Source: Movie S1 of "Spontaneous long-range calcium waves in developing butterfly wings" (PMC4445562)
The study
The authors expose the hindwing of living pupae of the blue pansy butterfly, Junonia orithya, soon after pupation by displacing the forewing, load it with a calcium dye, and film the tissue to ask whether calcium signalling could take part in wing scale and colour pattern development.

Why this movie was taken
It is part of the basic description of an intact hindwing, with no deliberate damage and no drug. The field is the border region (M3 and CuA1 compartments), which includes a prospective eyespot area. The paper says this area takes up little dye, probably because of its thick cuticle and dented shape, and looks darker than its surroundings; it is not labelled in the movie. The dye is Fluo-4 AM or Fluo-8 AM (which one is not stated), brighter when intracellular calcium rises, shown in pseudocolour (blue low, red high). Single panel, spinning-disc confocal. Printed clock 0 to 59 min 51 s; methods state 10 s intervals, but the file's 325 frames average about 11 s. Scale bar 400 µm.

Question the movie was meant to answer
Does the calcium signal in undamaged pupal wing tissue change over an hour, and if so, where and how?

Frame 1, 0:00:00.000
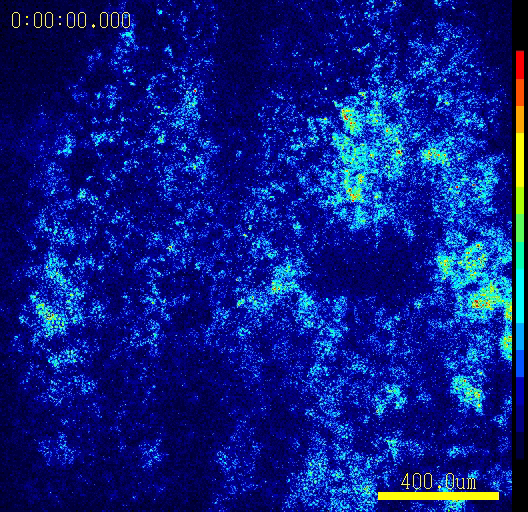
The system is the living hindwing of a freshly formed pupa: a thin, cuticle-covered bag of two epithelial sheets, with veins and tracheae between them. Over the coming days, some of these epithelial cells will become scale cells. In butterflies generally, cells at the future eyespot centre act as an organizer that instructs the colour of their neighbours.

Like other animal cells, these normally keep cytosolic calcium low by pumping it into the endoplasmic reticulum and out across the plasma membrane. Opening channels raises it briefly, and in other epithelia such rises can pass between cells through gap junctions or released messengers. The experiment asks whether an undamaged wing does this spontaneously.

At the start, the signal is already uneven. Most of the tissue gives a low, speckled Fluo signal, while brighter patches roughly 100 to 400 µm across, each probably spanning many cells, lie in both halves of the field and are strongest in one half. Between the brightest patches lies a dim area some 400 µm wide, possibly the poorly loaded prospective eyespot, so its dimness need not mean low calcium. Because dye loading and tissue relief also set brightness, one frame cannot separate active cells from well-loaded ones; change over time will.

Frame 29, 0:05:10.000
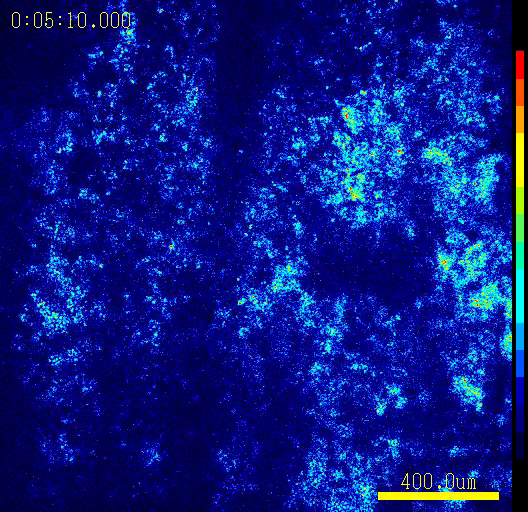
The wing epithelium is mostly coming down from a higher starting signal, yet two cell groups brighten on their own. Fluo signal falls at once across the weaker half, while the large bright group and the group beside the dim area on the weaker-half side hold for a minute or more before falling. Such a staggered fall would fit cells recovering from an earlier calcium rise, with pumps restoring rest. Recovery from handling, bleaching or dye leakage probably contributes, because even the strongest groups lose more than a tenth of their signal.

Against this decline, tissue along the dim area's edge farthest from the large bright group brightens from about 1:00 to 2:30 and has faded again by 5:10. A small group on the stronger half's outer side, level with the large bright group, rises between about 2:30 and 4:00. These look like local calcium transients shared by many cells, but no front links them.

The same groups stay brightest with the same outlines, which more probably reflects dye loading and tissue relief. The dim area barely changes, which may only mean that it is poorly loaded.

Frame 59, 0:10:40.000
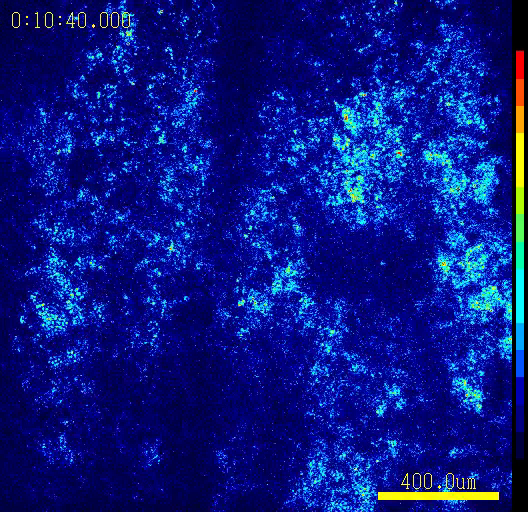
The weaker half now carries a calcium wave. At about 6:30 a small cell group on its inner side, level with the dim area, brightens. The rise then passes through successive neighbours to the outer edge, covering about 350 µm by 7:50. It next runs up that edge, toward the level of the large bright group, over roughly 400 µm between about 8:10 and 9:40. Both legs move at about 4 µm/s, and along the path Fluo signal rises locally by some 10–40% before fading.

A delay that grows steadily with distance is what relay between cells would produce; bleaching, uneven loading or a tilt of the tissue would not. In fruit-fly wing discs, comparable slow waves travel at about 0.8 µm/s and need store release through the IP3 receptor, the SERCA pump and the gap-junction protein Inx2 (PMC4980486). The same machinery is likely here but is not tested.

Inside the dim area, one point some 15–18 µm wide, a large cell or a few cells, has been strengthening slowly since the start and stands out by about 7 min without recruiting neighbours. It could have raised calcium or simply carry more dye.

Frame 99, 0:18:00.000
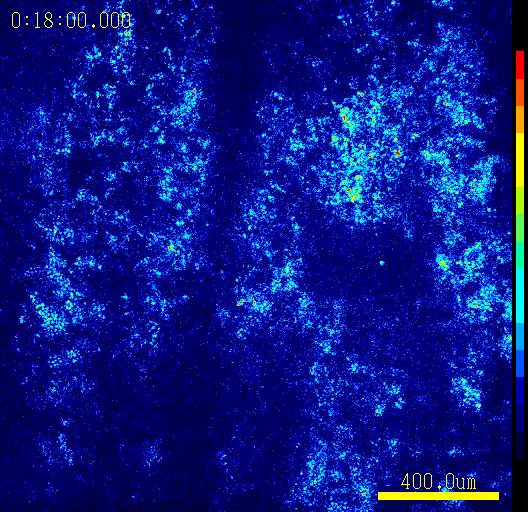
Both halves of the wing epithelium now fire. From about 12:15 a rise spreads outward from the middle of the weaker half and covers most of it by 13:40. Near 12:40 cells on the dim area's rim, beside the large bright group, brighten by up to about 40%, and the stronger half's outer side follows by about 14:30. A third event starts at the weaker half's outer edge near 16:00 and has involved its inner side by about 17:00.

Cells along that outer edge have thus peaked near 9:50, 13:40 and 16:40, about every three to four minutes. Repetition at one place suggests that each cell recovers, as pumps refill its stores and channels regain sensitivity, and can then be recruited again. The dim area itself gains a faint signal near 12:40, together with its rim, so its cells are probably poorly loaded rather than silent.

The lone point in the dim area strengthens steadily, with no pulse when its surroundings rise. It may be a stressed cell with sustained calcium, or one still converting dye. Under these waves, the group flanking the dim area away from the weaker half continues to fade slowly.

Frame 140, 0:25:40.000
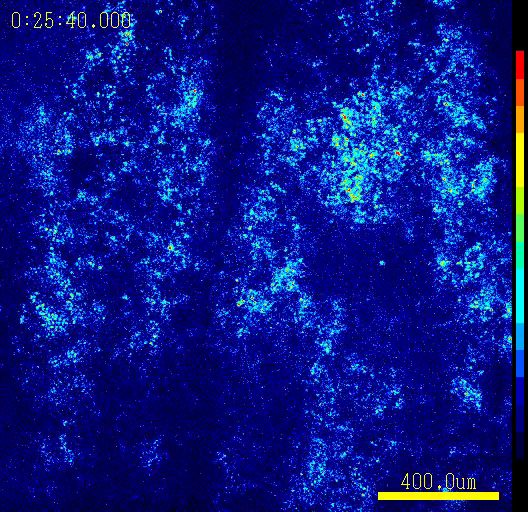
The dim area, possibly the prospective eyespot, now appears to be where a calcium wave begins. At about 19:50 a faint rise starts inside it and along its edge farthest from the large bright group. The opposite rim follows at 20:20 and tissue farther out beyond the first edge by 20:40. Light scattered from its brighter rim cannot explain a rise that comes no later than the rim's. In this species, spontaneous waves have been reported from the prospective eyespot focus (PMC11856899). A group flanking the dim area toward the weaker half had already risen near 18:15, so the trigger could instead have come from there.

The weaker half keeps its own, faster rhythm. One rise climbs its outer edge around 20:00–21:00 and passes inward by about 22:00. Another leaves the lower end of that edge near 23:00 and travels almost a millimetre to the upper end by 25:20, at about 6–7 µm/s. Such steady travel points to relay from cell to cell.

The lone cell strengthens only slightly now and does not pulse with the wave around it, which fits trapped dye or sustained calcium better than a part in the relay.

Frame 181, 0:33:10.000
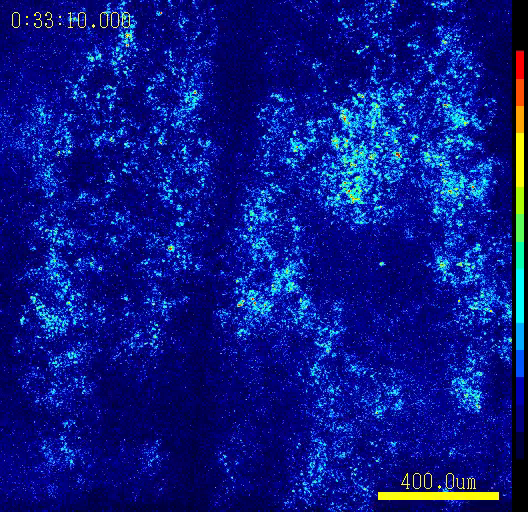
The dim area again leads a calcium wave through the stronger half. As this interval opens, the upper inner part of the weaker half peaks strongly, near 26:10, then drains. At about 26:30 the faint rise starts inside the dim area; its far edge follows at 26:42 and the rim beside the large bright group at about 27:05. On the side away from that group, the front runs some 600 µm by 27:50, at about 8 µm/s. This comes roughly seven minutes after the previous start, so some cells there may act as a repeating pacemaker, although a trigger below the visible level elsewhere is possible.

Meanwhile another front climbs the weaker half's outer edge between 27:30 and 30:00, at 5–6 µm/s. The epithelium is then quiet until about 32:00, when pumps have presumably restored rest and stores may be refilling. Near 32:30 cells flanking the dim area toward the weaker half rise. By 33:10 the weaker half's lower outer edge and a group beyond the dim area, at the stronger half's outer side, are brightening together, too far apart to share one visible front.

The lone cell stays nearly level throughout.

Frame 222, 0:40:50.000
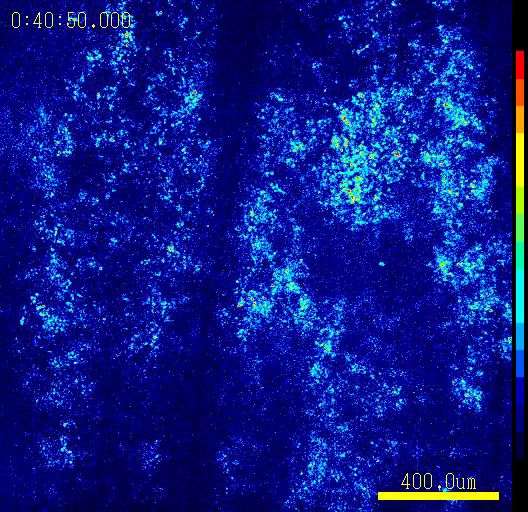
Calcium waves first leave the dim area, then arrive at it. Around 33:30–34:00 the weaker half's outer edge rises almost together, and the signal crosses inward to the dark strip by about 34:40 at 7 µm/s. At 33:40–33:55 the dim area leads again: both its rims follow near 34:10, and fronts move outward at about 6–8 µm/s, reaching tissue some 500 µm beyond it by 35:20.

The next event reverses direction. From about 37:45 the strongest rise so far, close to 40% in the upper outer edge of the weaker half, travels down that edge for about 900 µm by 39:45, at 7 µm/s. In the stronger half, fronts set out from opposite ends near 38:40 and 39:15 and converge on the dim area, which rises around 40:00–40:15. By 40:50 much of that half is elevated.

Changing directions suggest several possible starting sites competing in an excitable sheet, rather than one fixed source. Meeting fronts would be expected to stop each other, because the cells behind each have just fired and are likely to be refractory. The lone cell holds its level while this happens around it.

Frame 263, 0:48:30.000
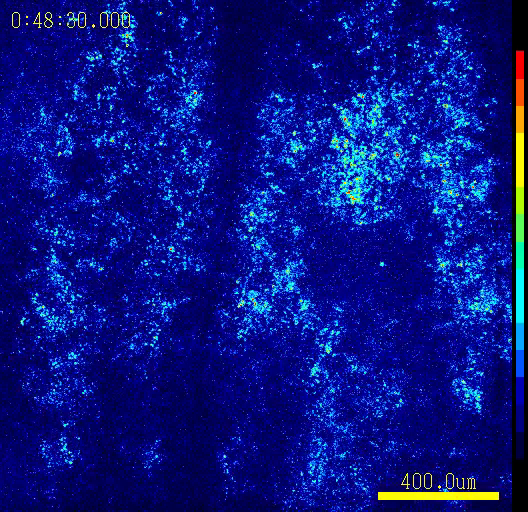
The epithelium finishes one collective rise and starts two more. In the stronger half the last front passes from the dim area's weaker-half rim to the dark strip by about 41:35, then fades there. Cells midway along the weaker half's outer edge fire at about 41:55, and the rise climbs 400 µm to the upper edge by 43:00 at about 6 µm/s; the lower edge peaks at about 43:35. Signal then drains until 48:30. A rise of about a minute and a fall of several suit fast channel opening and slower clearance by pumps. Bright points and the faint cells among them rise together, so these points are responding cells as well as well-loaded ones.

Near 45:00 the dim area and its rim beside the large bright group rise together. The front moves through that bright group, covering about 430 µm by 46:05 at 7 µm/s. The dim area's opposite rim follows at about 46:00 and the tissue beyond it by 46:40, a slower passage of under 4 µm/s. The large bright group therefore takes part and returns near its earlier level by 48:30. The lone cell stays nearly level.

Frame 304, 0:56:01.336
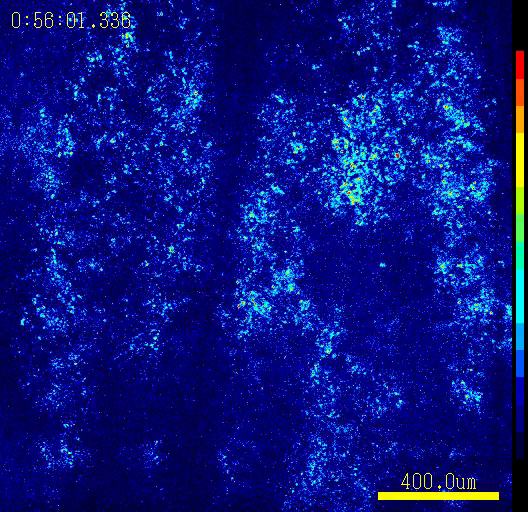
Each half of the epithelium fires again, on its own schedule. The weaker half rises first: signal appears low in it near 48:25, reaches the upper outer edge by about 49:10 and peaks before 50:00. Cells nearly 600 µm apart follow within a minute, faster than earlier fronts, so several groups may have fired almost together.

In the stronger half, a wave now crosses the dim area instead of clearly starting there. The flank away from the weaker half rises just before 52:00, the dim area and the rim beside the large bright group at about 52:20–52:40, the opposite rim at 53:05 and the weaker-half flank at about 53:20. That is some 570 µm at roughly 7 µm/s. The front weakens at the dark strip, where only a slight rise is visible near 54:00.

Another front starts midway along the weaker half's outer edge near 53:40 and climbs to the upper edge by about 54:40, where signal peaks near 55:20. It begins while the other wave is still reaching the strip and far from it, so it is probably separate. The lone cell varies by a few per cent around its plateau, without following the wave.

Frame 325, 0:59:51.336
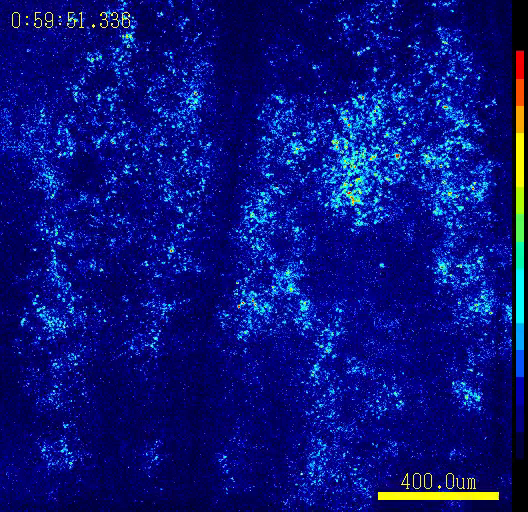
The epithelium ends the hour still sending waves. As the upper outer edge of the weaker half drains, a new rise starts low on the same edge near 56:35 and climbs almost 700 µm by 58:25, at about 6 µm/s. Signal in the upper edge is rising again by 59:50, as would happen when this front arrives in cells that have recovered.

In the stronger half, the dim area and its rim beside the large bright group brighten together near 58:05. The rim farthest from that group follows at about 58:50, and the flank toward the weaker half near 59:10. The last comparable rise here came near 52:20, so this region fires about every six to seven minutes, whereas the outer edge of the weaker half does so about every four to five. Different rhythms imply that the two halves pace themselves largely independently.

The lone cell remains visible and joins neither rhythm. These last rises cross tissue with unchanged outlines, and their delays grow with distance, so focus drift is an unlikely cause. Whether cells use the timing of such waves for scale or colour fate is not shown.

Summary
The early pupal hindwing epithelium behaves as an excitable sheet: cells raise calcium, pass the rise to neighbours and recover within minutes. Over a stable pattern of bright groups, which mostly reflects dye loading and tissue relief, undamaged tissue repeatedly carried low waves, with Fluo signal rising locally by roughly 10–40%. Most followed fronts moved at about 4–8 µm/s, and some crossed nearly a millimetre.

After an initial fall with two local rises, the first clear wave crossed the weaker half at 6:30–9:40. That half then fired about every four to five minutes, usually with fronts climbing its outer edge, but descending it at 37:45–39:45. The stronger half fired about every six to seven minutes. Rises began in the dim area, possibly the prospective eyespot, or at its edge, near 19:50, 26:30 and 33:40, and spread outward. Near 40:00 fronts instead converged on it, and near 52:20 one crossed it. In fruit-fly wing discs, slow waves need IP3 receptors, SERCA and gap junctions (PMC4980486); the movie does not test these here.

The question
Yes. The signal changes throughout the hour, in both halves, as recurrent travelling waves. The best evidence is that the delay grows steadily with distance along many paths, in different directions, while bright and faint cells in a region rise together. Bleaching, loading or a focus shift would not do this; slow trends in brightness may still come from them. The dim area's rises are faint, so its role as a source is supported by timing in three waves but not proven; published work on this species also reports waves from the eyespot focus (PMC11856899). Exposing the wing and loading dye may themselves promote activity. The movie does not test effects on scales or colour.

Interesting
1. One point in the dim area, a large cell or a few cells, brightens for about half an hour, then stays bright without pulsing as waves pass. It could be stressed, specialised or dye-filled. Confidence that it ignores the waves is fairly high; that calcium causes its brightness, low. A ratiometric sensor plus a cell-death dye would test it.

2. A dark strip separates the two halves, probably a vein or fold between wing compartments. Waves reach it from either side and weaken; none can be followed clearly across, though a rise near 18:15 might have crossed. The two sides keep different rhythms. Confidence that it limits waves is moderate. Mapping veins and triggering a rise on one side, with and without gap junction blockers, would test this.

3. The dim area sometimes starts waves and sometimes receives them. It may be a pacemaker that faster sources override, or just one of several excitable sites. Confidence that it can lead is moderate. Ablating or silencing its centre, with better dye loading or a genetic sensor, would show whether the six-to-seven-minute rhythm depends on it.

